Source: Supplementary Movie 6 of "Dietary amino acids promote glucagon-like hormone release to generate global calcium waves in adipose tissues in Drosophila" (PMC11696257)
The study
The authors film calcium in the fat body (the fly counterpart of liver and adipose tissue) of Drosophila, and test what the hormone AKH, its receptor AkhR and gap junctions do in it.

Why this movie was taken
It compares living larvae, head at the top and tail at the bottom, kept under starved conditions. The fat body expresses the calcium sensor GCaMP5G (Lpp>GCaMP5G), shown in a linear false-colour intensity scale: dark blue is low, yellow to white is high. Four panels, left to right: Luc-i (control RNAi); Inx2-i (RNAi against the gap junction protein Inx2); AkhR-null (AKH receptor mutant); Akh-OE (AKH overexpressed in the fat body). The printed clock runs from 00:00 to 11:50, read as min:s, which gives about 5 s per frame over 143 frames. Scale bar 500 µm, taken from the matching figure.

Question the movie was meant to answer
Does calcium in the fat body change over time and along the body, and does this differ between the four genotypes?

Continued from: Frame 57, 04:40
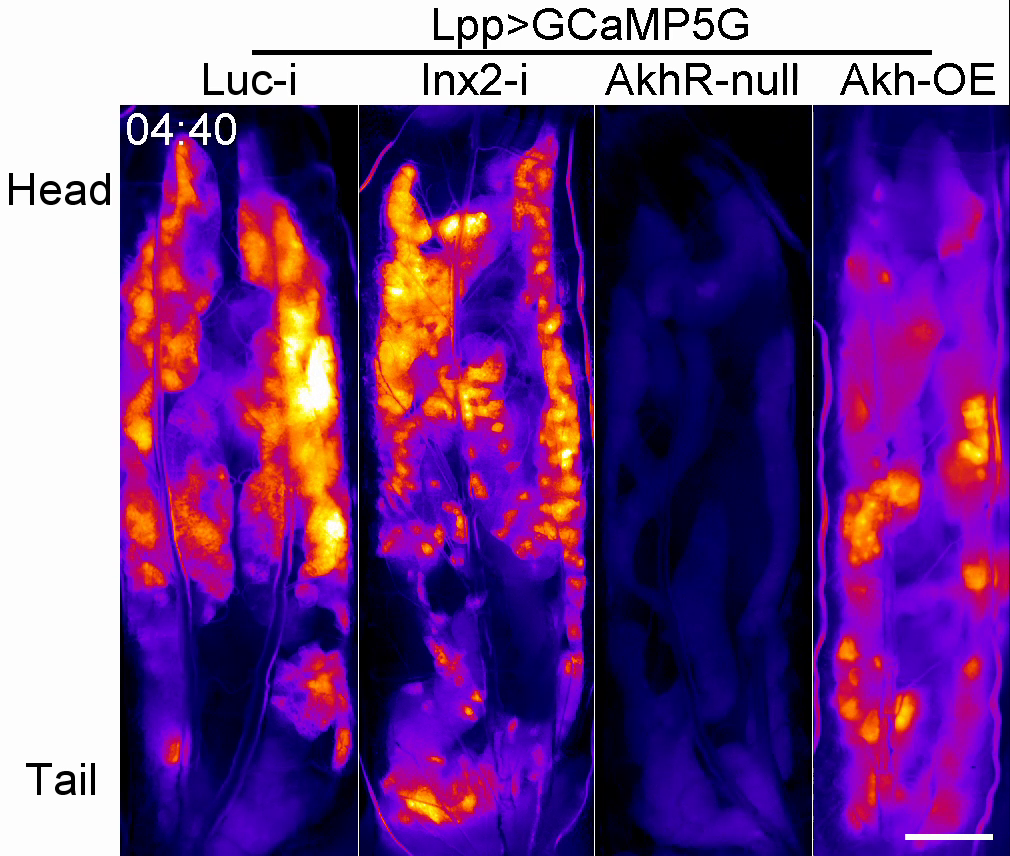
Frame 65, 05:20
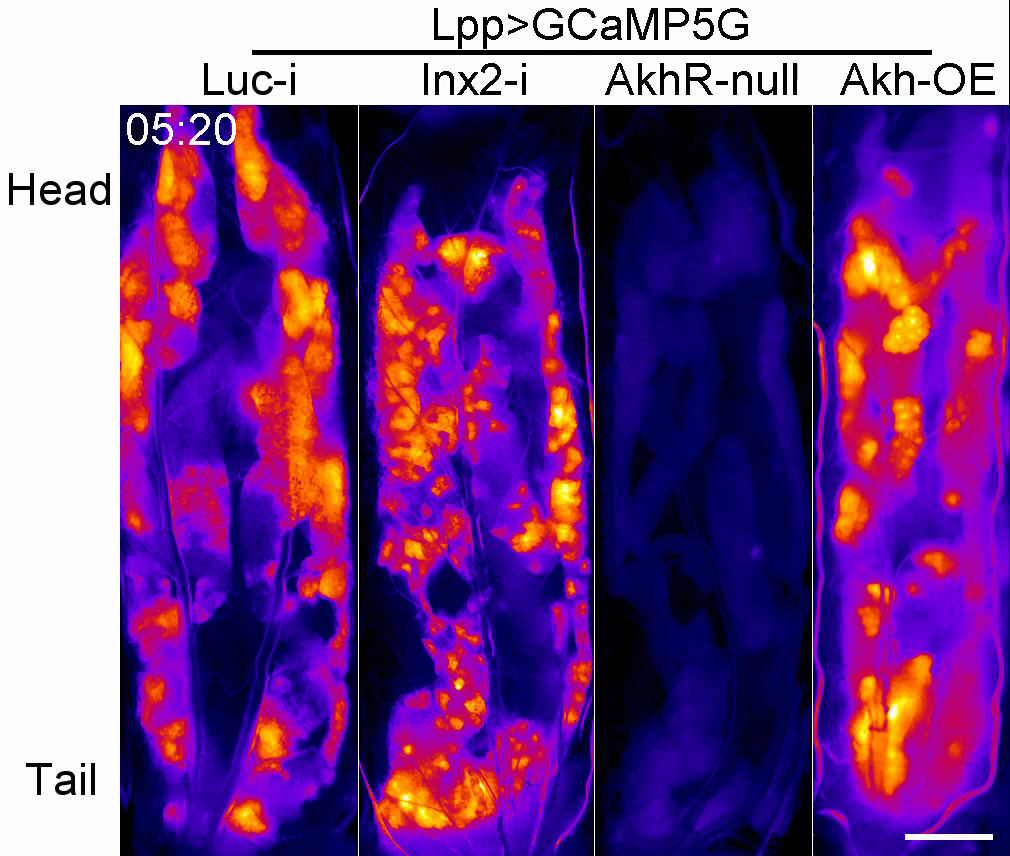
The second round now reaches the tail in both the control and the Inx2-depleted fat body. In the control, the bright mid-body flank eases and neighbouring lobes quiet, while from about 04:55 new foci switch on among the tail lobes on both sides. The earlier tail cluster fades by about 05:05, so tail cells respond in patches. The foremost lobes stay active, so recovery is not following the first wave's strict order.

Inx2-depleted tail tissue fills in as the anterior sheet breaks from a nearly uniform response into a mosaic, repeating the tailward order about four minutes after the first. The bridge re-brightens from about 05:00, so its dimming was incomplete. Sustained AKH could keep some cells firing.

In Akh-OE, anterior clusters ignite strongly from about 04:55 and the tail cluster lengthens along its lobe, while one flank cluster fades.

AkhR-null tissue shows a few faint, cell-sized spots appearing at separate sites. Overlap alone no longer explains them well; they may be rare receptor-independent events, but they recruit no neighbours.

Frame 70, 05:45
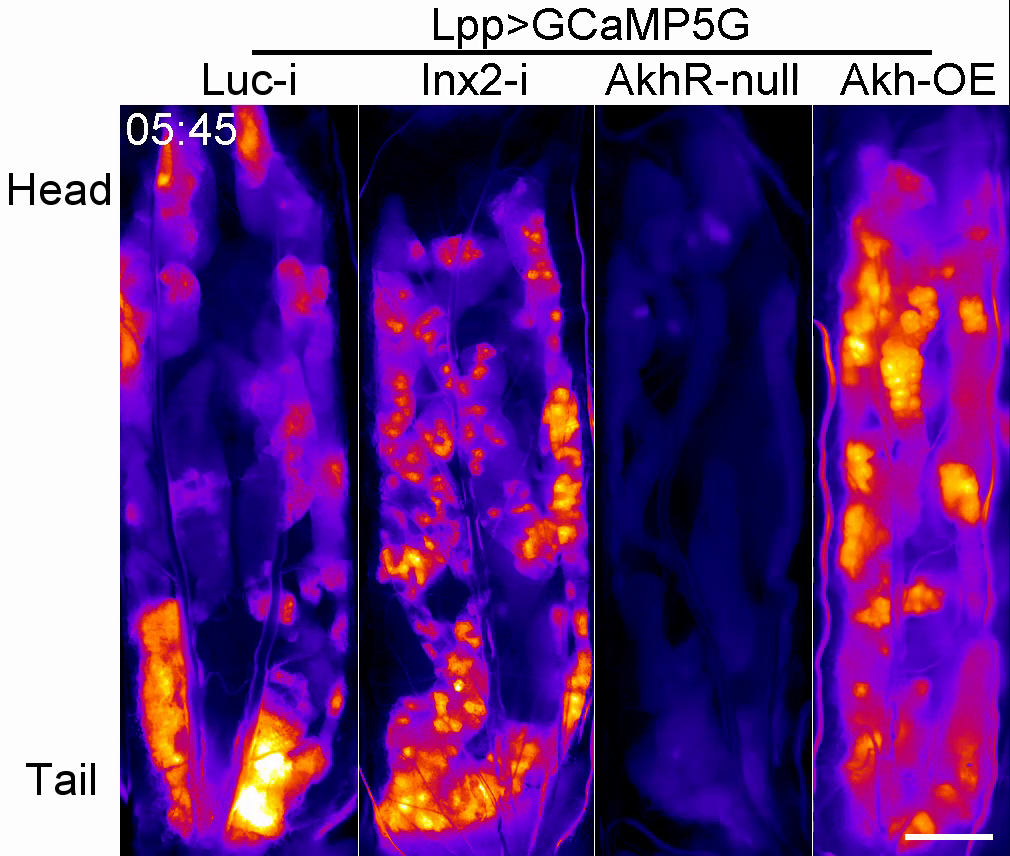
The control's second round now concentrates in the tail, as the first did nearly four minutes earlier. Separate tail foci on both sides broaden and merge within about 20 s into almost continuous active lobes, while mid-body and most anterior adipocytes recover; only the foremost tips stay partly active. Activity therefore still shifts tailward despite its scattered start. Renewed AKH probably excites the lobes, with junctions smoothing the response across cells.

Inx2-depleted tissue shows the same shift without that smoothness: the bridge fades and the anterior sheet breaks down into single active cells, while tail and flank tissue stays high but patchy.

In Akh-OE, the long tail cluster collapses by about 05:30, mid-body clusters join along their lobe, and an opposite flank cluster ignites around 05:35, so local sites again alternate.

In AkhR-null, one anterior spot brightens and enlarges, with faint spots appearing nearby, so my statement that such events recruit no neighbours was too strong. Weak, local receptor-independent calcium signals seem possible, but no body-long wave follows.

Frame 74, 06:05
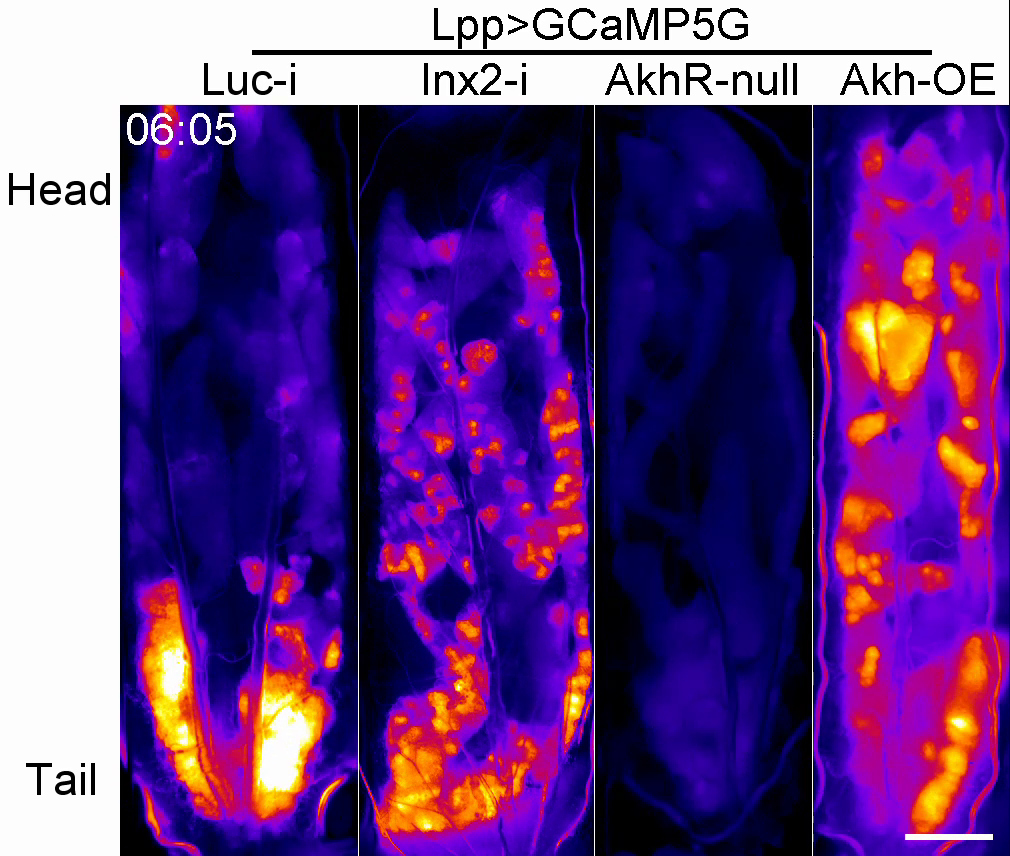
The control's second round ends as the first did, with calcium high only in the tail. Mid-body and anterior adipocytes drop to near resting levels, apart from tiny foremost spots, while both tail lobes brighten further. One lobe starts to dim at its head end, yet the opposite lobe recruits adjoining cells headward, so local spread, probably through junctions, can run against the body-wide order.

Inx2-depleted cells mostly hold their states: active cells keep sharp borders with quiet neighbours, although one small mid-body group grows and the tail stays high. Such persistent differences suggest that poorly coupled cells cannot even out their calcium.

In Akh-OE, neighbouring anterior clusters consolidate into one strong block, and patches along a tail flank lobe join from its tail end over roughly a millimetre by 06:05. Local AKH with intact junctions could produce such lobe-sized events.

The AkhR-null spots fade without spreading further, so these receptor-independent signals remain weak and brief.

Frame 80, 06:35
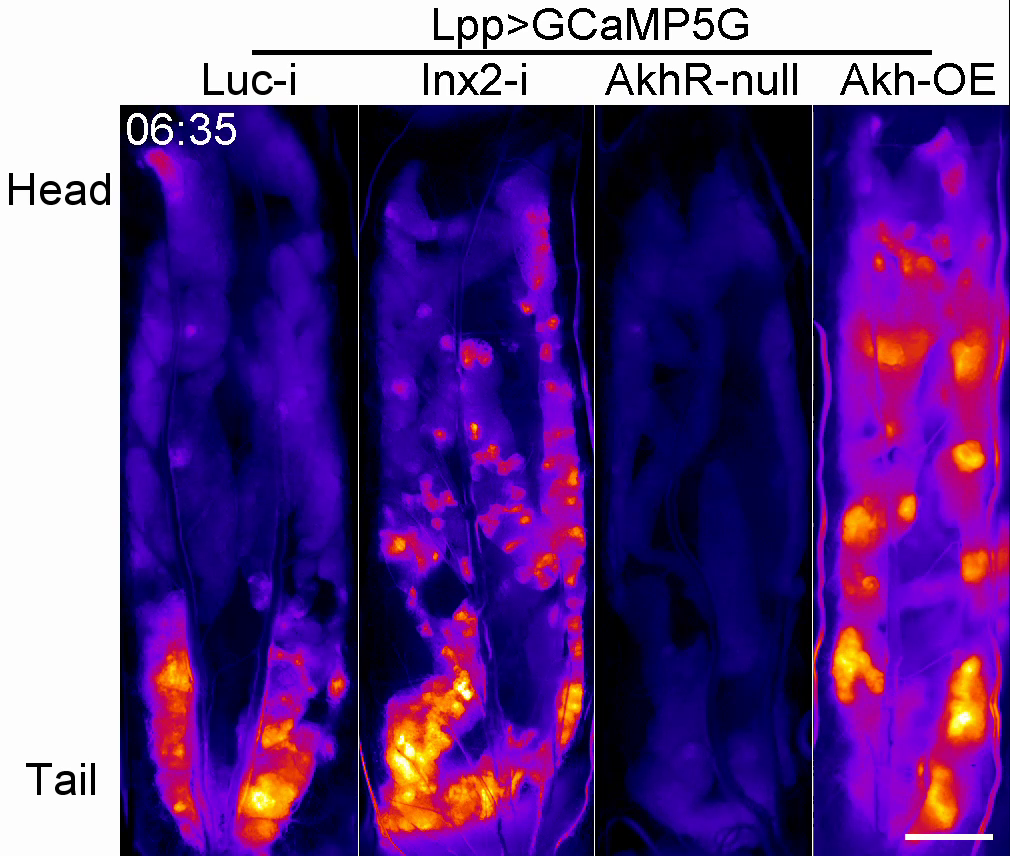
The control's tail adipocytes pass their second peak and start to recover. Both tail lobes are strongest around 06:05-06:10, just over four minutes after their first peak, then dim within about 25 s, starting at their head ends and leaving patches nearer the tail. The headward recruitment I noted stops by about 06:20 and reverses, so it was brief. Pumps probably outpace calcium release as AKH drive wanes or receptors desensitise.

Inx2-depleted tissue no longer holds its state: the anterior bridge and many mid-body cells switch off one by one, while one tail lobe strengthens. Activity thus still ends up in the tail without normal coupling, through unsynchronised single-cell shutdowns.

In Akh-OE, the large anterior block shrinks after about 06:15 and the long tail event splits in two, while a cluster on the opposite flank grows. Local hormone could restart lobes as others recover.

AkhR-null tissue shows new faint spots near head and tail, but none spreads.

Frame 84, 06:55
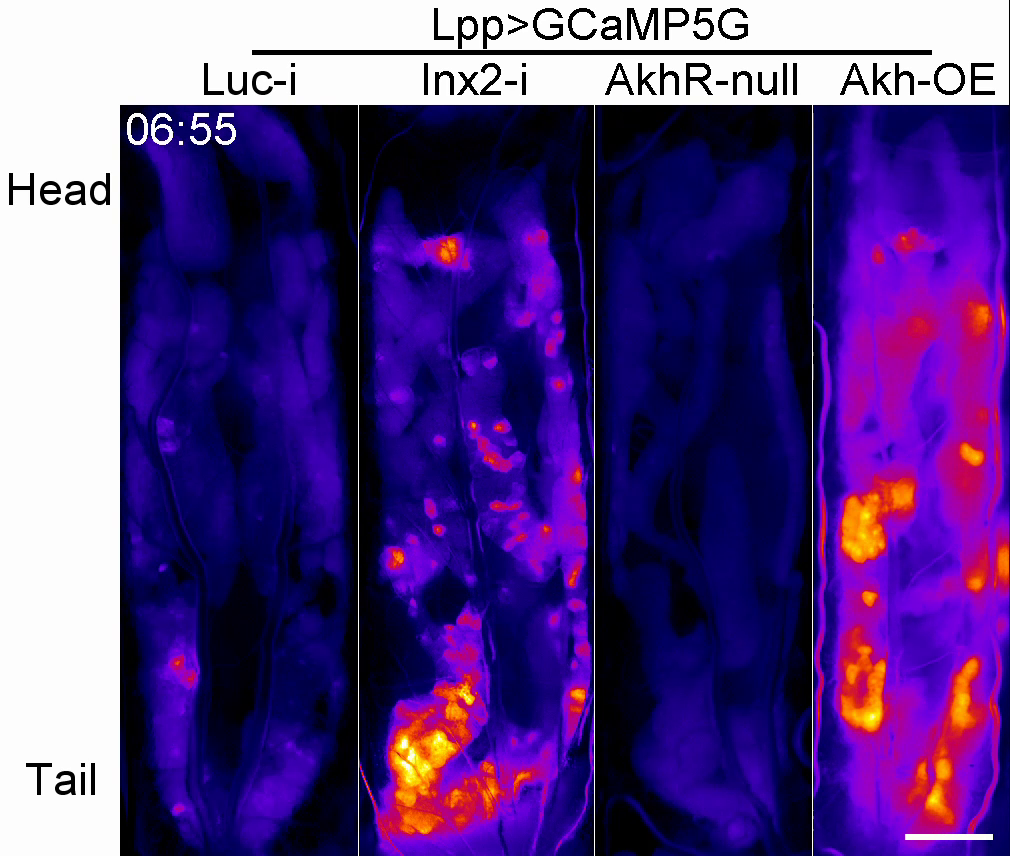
The control's second round ends in a nearly body-wide quiet phase. Both tail lobes collapse together, losing most of their signal by 06:45-06:50, and only a small group of adipocytes beside a trachea stays active. Junctions probably help these cells shut down in near unison as AKH drive falls.

Inx2-depleted tail tissue instead keeps high calcium in one lobe, now broken into sharply bordered active patches, while the adjoining sheet dims unevenly. Poor coupling may prolong this uneven recovery, though the two larvae could simply be at different phases. The anterior bridge re-ignites from about 06:45, before the tail has recovered, so rounds can overlap here.

In Akh-OE, anterior clusters weaken, but one flank cluster shifts headward at roughly 10 µm/s as a tail-flank cluster extends tailward and dims at its head end. Local waves therefore run in both directions, as multiple hormone sources would allow. The split tail event rejoins.

AkhR-null spots fade, and the tissue stays low.

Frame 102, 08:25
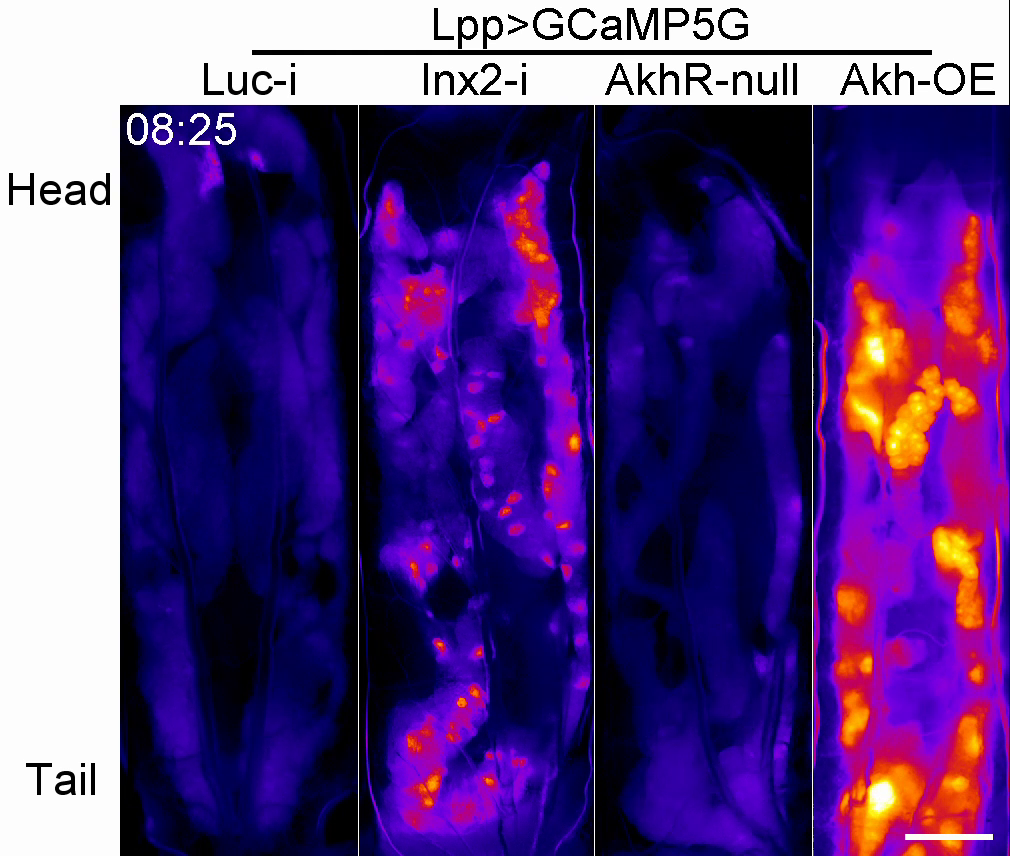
The control fat body stays almost silent through this interval, so its pause after the second round lasts well over a minute. Brief mid-body spots fade by about 07:40, then small groups of adipocytes in the foremost lobes switch on from about 08:05. They have recruited little tissue by 08:25, so they may be isolated firing rather than the start of a round; AKH is perhaps still too low to bring neighbours to threshold.

Inx2-depleted tissue is active again in front. The bridge passes activity into the adjoining lobe by 07:40, then fades as the opposite lobe strengthens, while the tail breaks into scattered cells. This weak anterior round overlaps the end of the previous one and has not yet moved on to the tail.

In Akh-OE, anterior flank clusters enlarge and join, the tail cluster intensifies, and a midline cluster lengthens headward from about 07:55 and arches toward the opposite flank, probably because local AKH is relayed through intact junctions.

AkhR-null tissue gives its widest response so far, which corrects my view that these signals stay cell-sized. A multicellular anterior cluster appears at 07:35-07:55, an anterior flank lobe brightens from 07:40, and the opposite flank and tail follow at 08:00-08:15 in strips hundreds of micrometres long. The signal is weak and mostly gone by 08:25. Body movement may contribute, but the spots stay fixed to their lobes.

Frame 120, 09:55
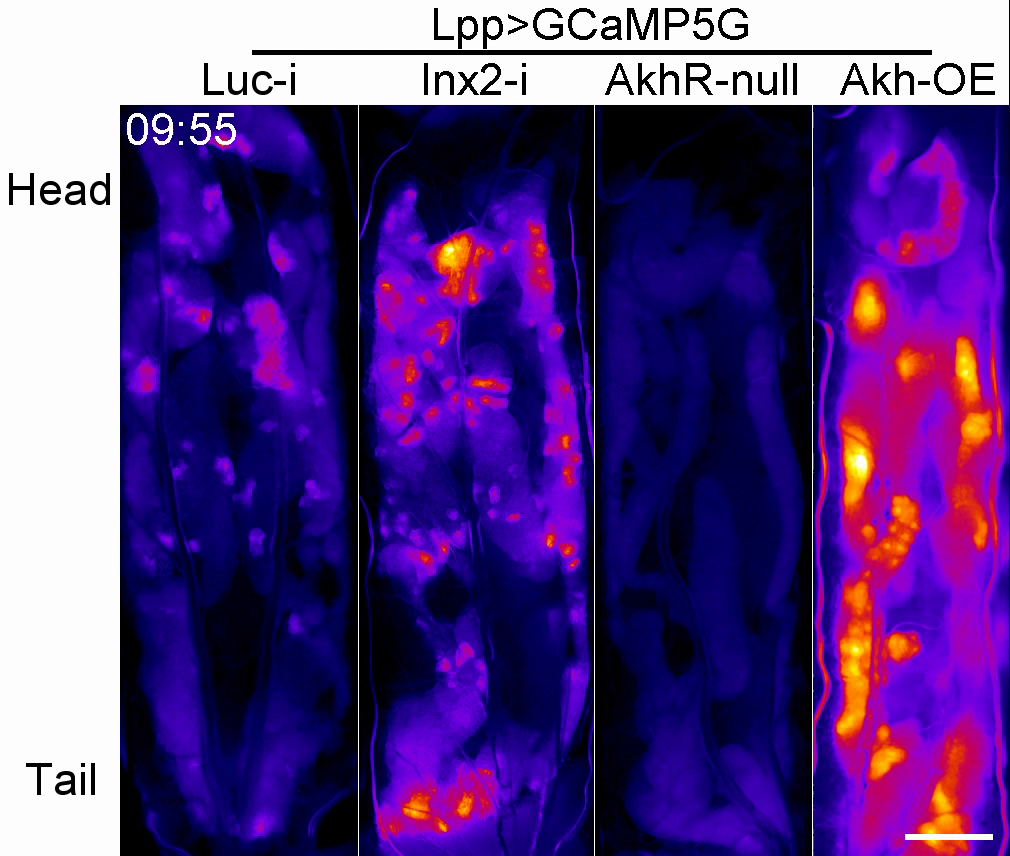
The control's third round starts now. The foremost spots of 08:25 shrink to a weak remnant by about 08:55, then a foremost group lights again near 09:05, single cells farther back join from about 09:25, and by 09:55 these have grown into multicellular patches in the anterior and mid-body, with only small spots toward the tail. That puts about six minutes between the onsets of the second and third rounds, longer than the gap of about 4 min 40 s between the first two mid-body peaks. A fixed recovery clock therefore fits poorly; variable AKH release is likelier.

Inx2-depleted tail cells strengthen slightly from about 09:10 while anterior lobes break into scattered cells. The bridge re-ignites by 09:40, roughly three minutes after its last start, so rounds overlap again.

In Akh-OE, a spot in the foremost lobe becomes a small ring by 09:10, then widens to an arc roughly 600 µm across as its centre recovers. An expanding front with a temporarily unresponsive interior suggests a relay between adipocytes, through junctions or local AKH. The arched midline cluster breaks up, and from about 09:35 new midline and flank clusters travel headward at roughly 10-13 µm/s.

AkhR-null tissue returns to uniformly low signal.

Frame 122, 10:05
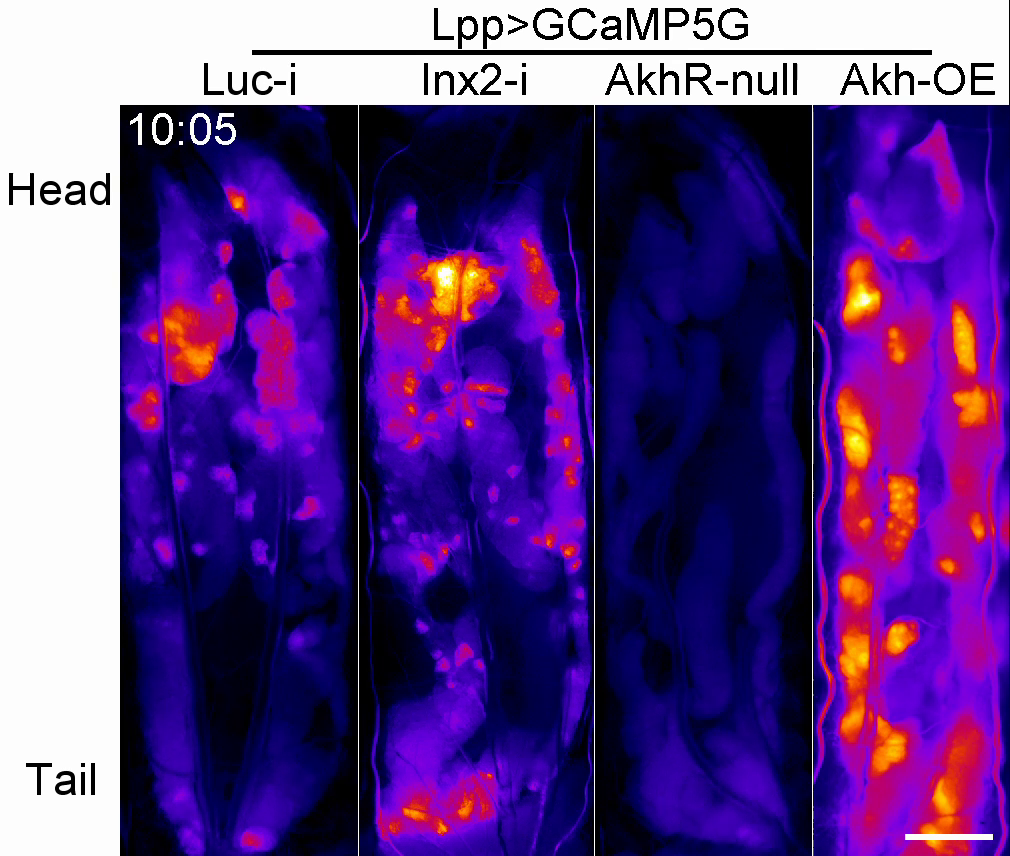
Control adipocytes now recruit one another quickly enough to turn scattered foci into a lobe-wide response. In one anterior lobe, a small group at the inner edge is joined by further active patches, and within 10 s they fuse to fill almost the whole lobe, some 400 µm across. Because it fills from several foci, renewed AKH probably brings many cells close to threshold while junctions help close the gaps. The opposite lobe strengthens and adds cells tailward. A spot at the tail tip also brightens while most tissue ahead of it stays quiet, so no single front links them.

Inx2-depleted tissue also recruits within seconds: activity in the bridge spreads to its other half by 10:00, but surrounding cells remain a mosaic. Residual Inx2 or a shared hormone pulse could explain this.

In Akh-OE, the expanding arc breaks into segments and the long tail-flank cluster splits, so these local events are ending piecemeal. AkhR-null lobes move but stay low.

